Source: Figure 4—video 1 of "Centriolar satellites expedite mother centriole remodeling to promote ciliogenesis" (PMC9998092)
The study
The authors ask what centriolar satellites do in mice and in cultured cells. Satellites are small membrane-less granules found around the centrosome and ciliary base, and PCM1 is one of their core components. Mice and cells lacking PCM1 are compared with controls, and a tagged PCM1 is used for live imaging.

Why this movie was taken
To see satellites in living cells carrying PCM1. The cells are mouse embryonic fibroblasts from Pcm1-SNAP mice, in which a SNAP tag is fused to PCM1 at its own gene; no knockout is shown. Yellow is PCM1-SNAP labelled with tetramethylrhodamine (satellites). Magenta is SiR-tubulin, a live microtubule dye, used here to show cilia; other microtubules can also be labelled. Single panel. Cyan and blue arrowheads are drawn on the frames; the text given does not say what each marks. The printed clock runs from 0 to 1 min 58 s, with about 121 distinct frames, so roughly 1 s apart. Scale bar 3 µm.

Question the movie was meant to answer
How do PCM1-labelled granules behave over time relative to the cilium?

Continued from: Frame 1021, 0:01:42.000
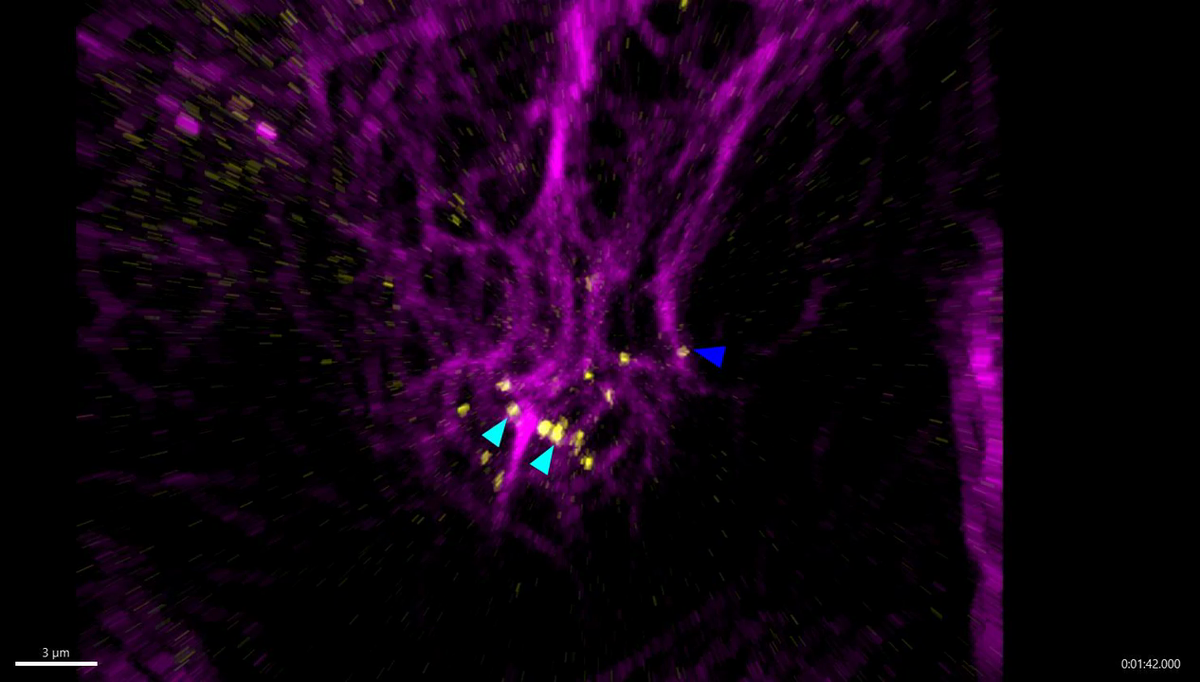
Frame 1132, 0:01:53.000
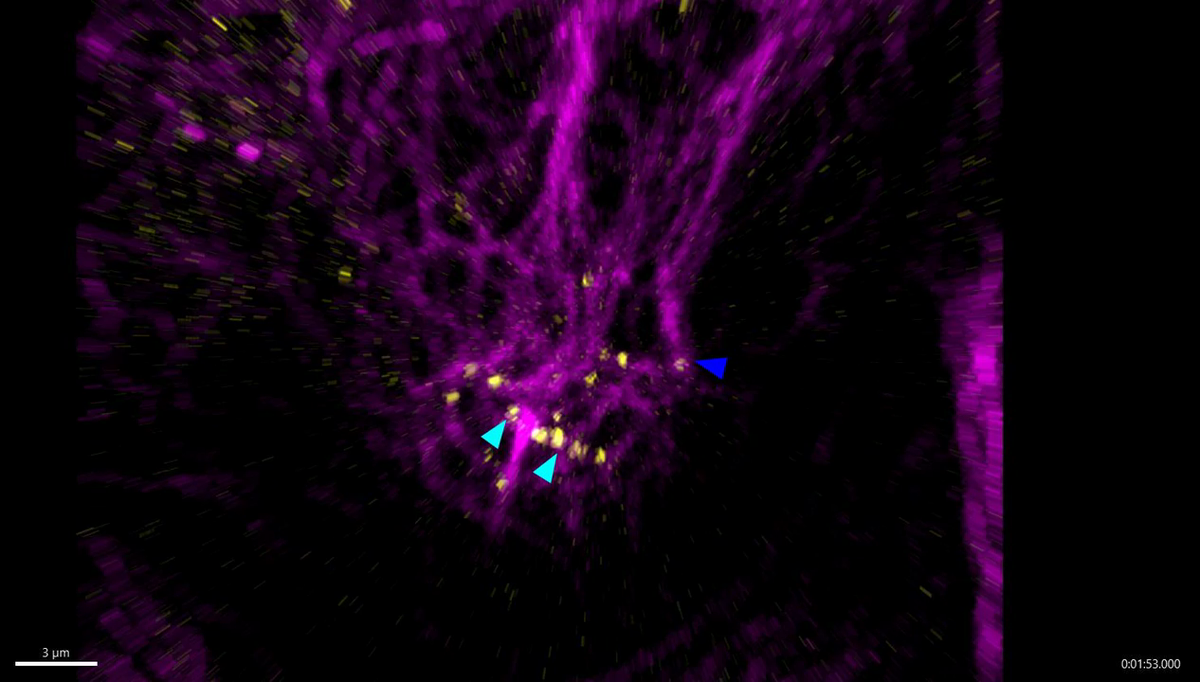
The satellites beside the putative cilium keep shuffling without leaving it, while the returning one settles near the cluster's outer edge. That PCM1 granule holds until about 105 s, moves inward roughly 0.4 µm by 107 s, then stays almost still to 113 s. The small step recovers its late backward slip, so the slip was not a lasting reversal. Having reached the end of its bundle, it may be tethered or waiting for a motor to re-engage.

On one side of the rod's bright end, two bright satellites stay about 0.6-0.7 µm apart to 111 s, close up into one lobed mass at 112 s, and are about 0.8 µm apart at 113 s: one more meeting that does not end in fusion. On the other side, the pair at the marked site widens from roughly 0.9 to 1.3 µm as the outer member shifts away and the other stays at the rod's end. The granule along the rod's thin part comes closer, from about 0.4 to 0.2 µm off its axis, so the two now overlap in projection. PCM1 granules also appear at the cluster's edge at 103 s and flank by 111 s, with no path seen, so probably from focus. These slow, sub-micrometre moves fit loose local retention more than directed transport.

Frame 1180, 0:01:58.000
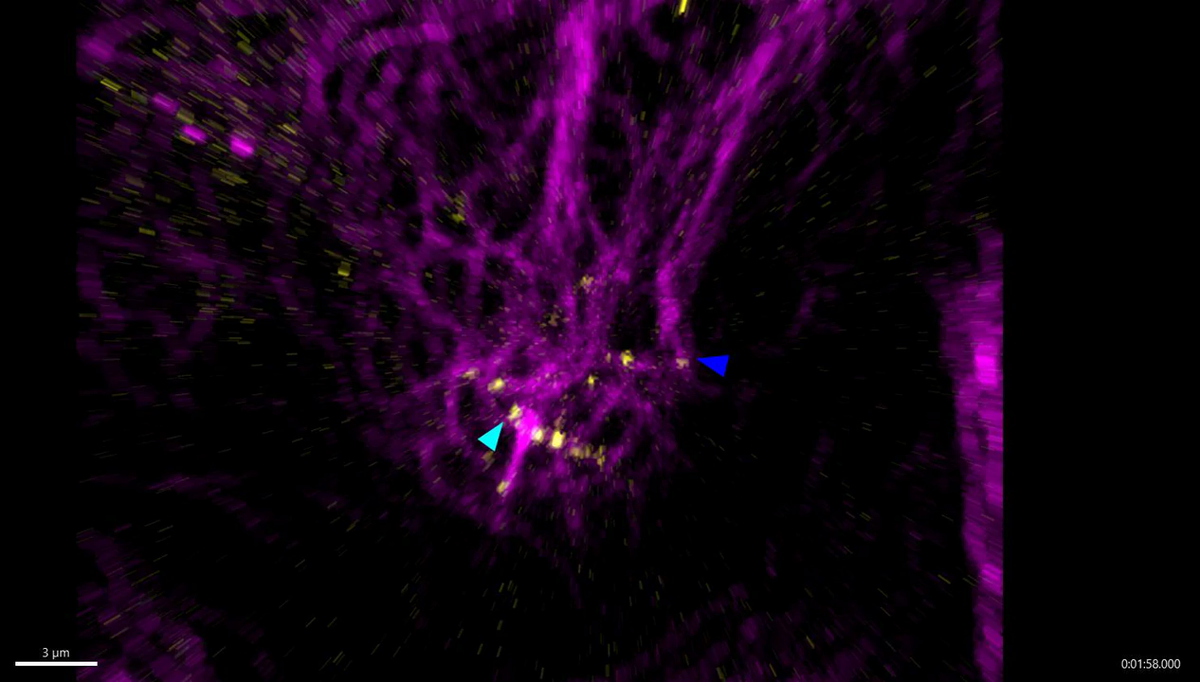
The satellites end the movie largely stationary. The returning PCM1 granule holds at the lower end of its microtubule bundle, near the cluster's outer edge, moving less than about 0.1 µm from 113 to 118 s. It is probably still tethered or waiting for a motor, and its return stops just short of the granules beside the putative cilium.

The two bright satellites on one side of the rod's bright end remain separate, the marked granule on the other side stays against it, and the granule along the thin part still overlaps the rod at 118 s. A satellite at the cluster's flank fades from 114 s and is lost by about 116 s without an outward path. Total PCM1 signal in the cluster dips over the last seconds but ends within about 10% of its starting level, so bleaching or collective dispersal is unlikely; a focus change fits better, though local disassembly of the lost granule cannot be excluded.

Over two minutes, most satellites were loosely retained and regrouped reversibly near the rod, while one made a burst-like outward and return journey along microtubules.

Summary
PCM1 assembles centriolar satellites, which in other cells depend on microtubules and dynein for their position around the centrosome and cilium (PMC5219025, PMC6549029), while scaffold interactions probably let them cluster. Here most satellites stayed within a few micrometres of a tubulin-rich rod, probably the primary cilium, for the full 118 s. They jiggled and regrouped: three drew together by 14 s and were coming apart again from 15-18 s; one large satellite looked round from 60 to 75 s, then both marked satellites opened into several granules by 77 s.

One satellite at the cluster's edge behaved differently. It flickered until 14 s, was bright again at 15 s, then ran outward along a microtubule bundle at about 0.9 µm/s (fastest second near 1.6 µm/s), stopping at 24 s. After a long pause with brief excursions, it returned in bursts from about 76 to 97 s, slipped back slightly, and settled at the cluster's edge by 107 s. Its speed and path favour motor transport, probably by kinesin outward and dynein inward, though neither motor was shown.

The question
Partly. PCM1 granules near the putative cilium are retained but dynamic: they mostly shift by less than a micrometre, meet, separate and change shape without leaving as a group (0, 39, 66, 102 and 118 s). At least one granule also travels several micrometres away and back on microtubules (15-24 s out, 76-107 s back). Granules repeatedly overlap the rod's bright end, some briefly (38-41 and 82-88 s), one lying against it from about 96 s onward. Another approaches the rod's thin part, from about 1 µm off its axis at 50 s to 0.4 µm at 76 s and overlapping by 112-118 s. All of these could be overlap in depth, and none shows cargo entering the cilium. The movie cannot separate fusion and fission from close packing, confirm the cilium's identity, or show whether one cell is typical.

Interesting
1. The travelling satellite ends within about 0.1 µm of its starting position. This could mean a preferred docking site at the bundle's end, or just track geometry. Confidence is low: it is one granule, and its identity across the flicker at 14 s is inferred. Tracking many granules with a microtubule-end marker, with and without dynein or kinesin inhibition, would test it.

2. Touching satellites repeatedly come apart again. Single satellites are described as 70-100 nm granules (PMC6549029), so the half-micrometre bodies here are probably clusters whose members adhere without mixing, unlike readily coalescing liquid droplets. Confidence is moderate for regrouping, low for material state, because the light microscope cannot resolve the members. Two-colour SNAP labelling, half-granule bleaching and faster volumetric super-resolution imaging would test mixing.

3. A faint granule stays among the microtubules 5-6 µm from the rod's bright end throughout the movie, never more than about 0.6 µm from where it began, while the travelling one moves several micrometres. Satellites may differ in motor or anchor content. Confidence is low to moderate: its slow wandering argues against a fixed background spot, but it is one granule. Tracking many granules, an unlabelled control and co-imaging of motor adaptors would test this.

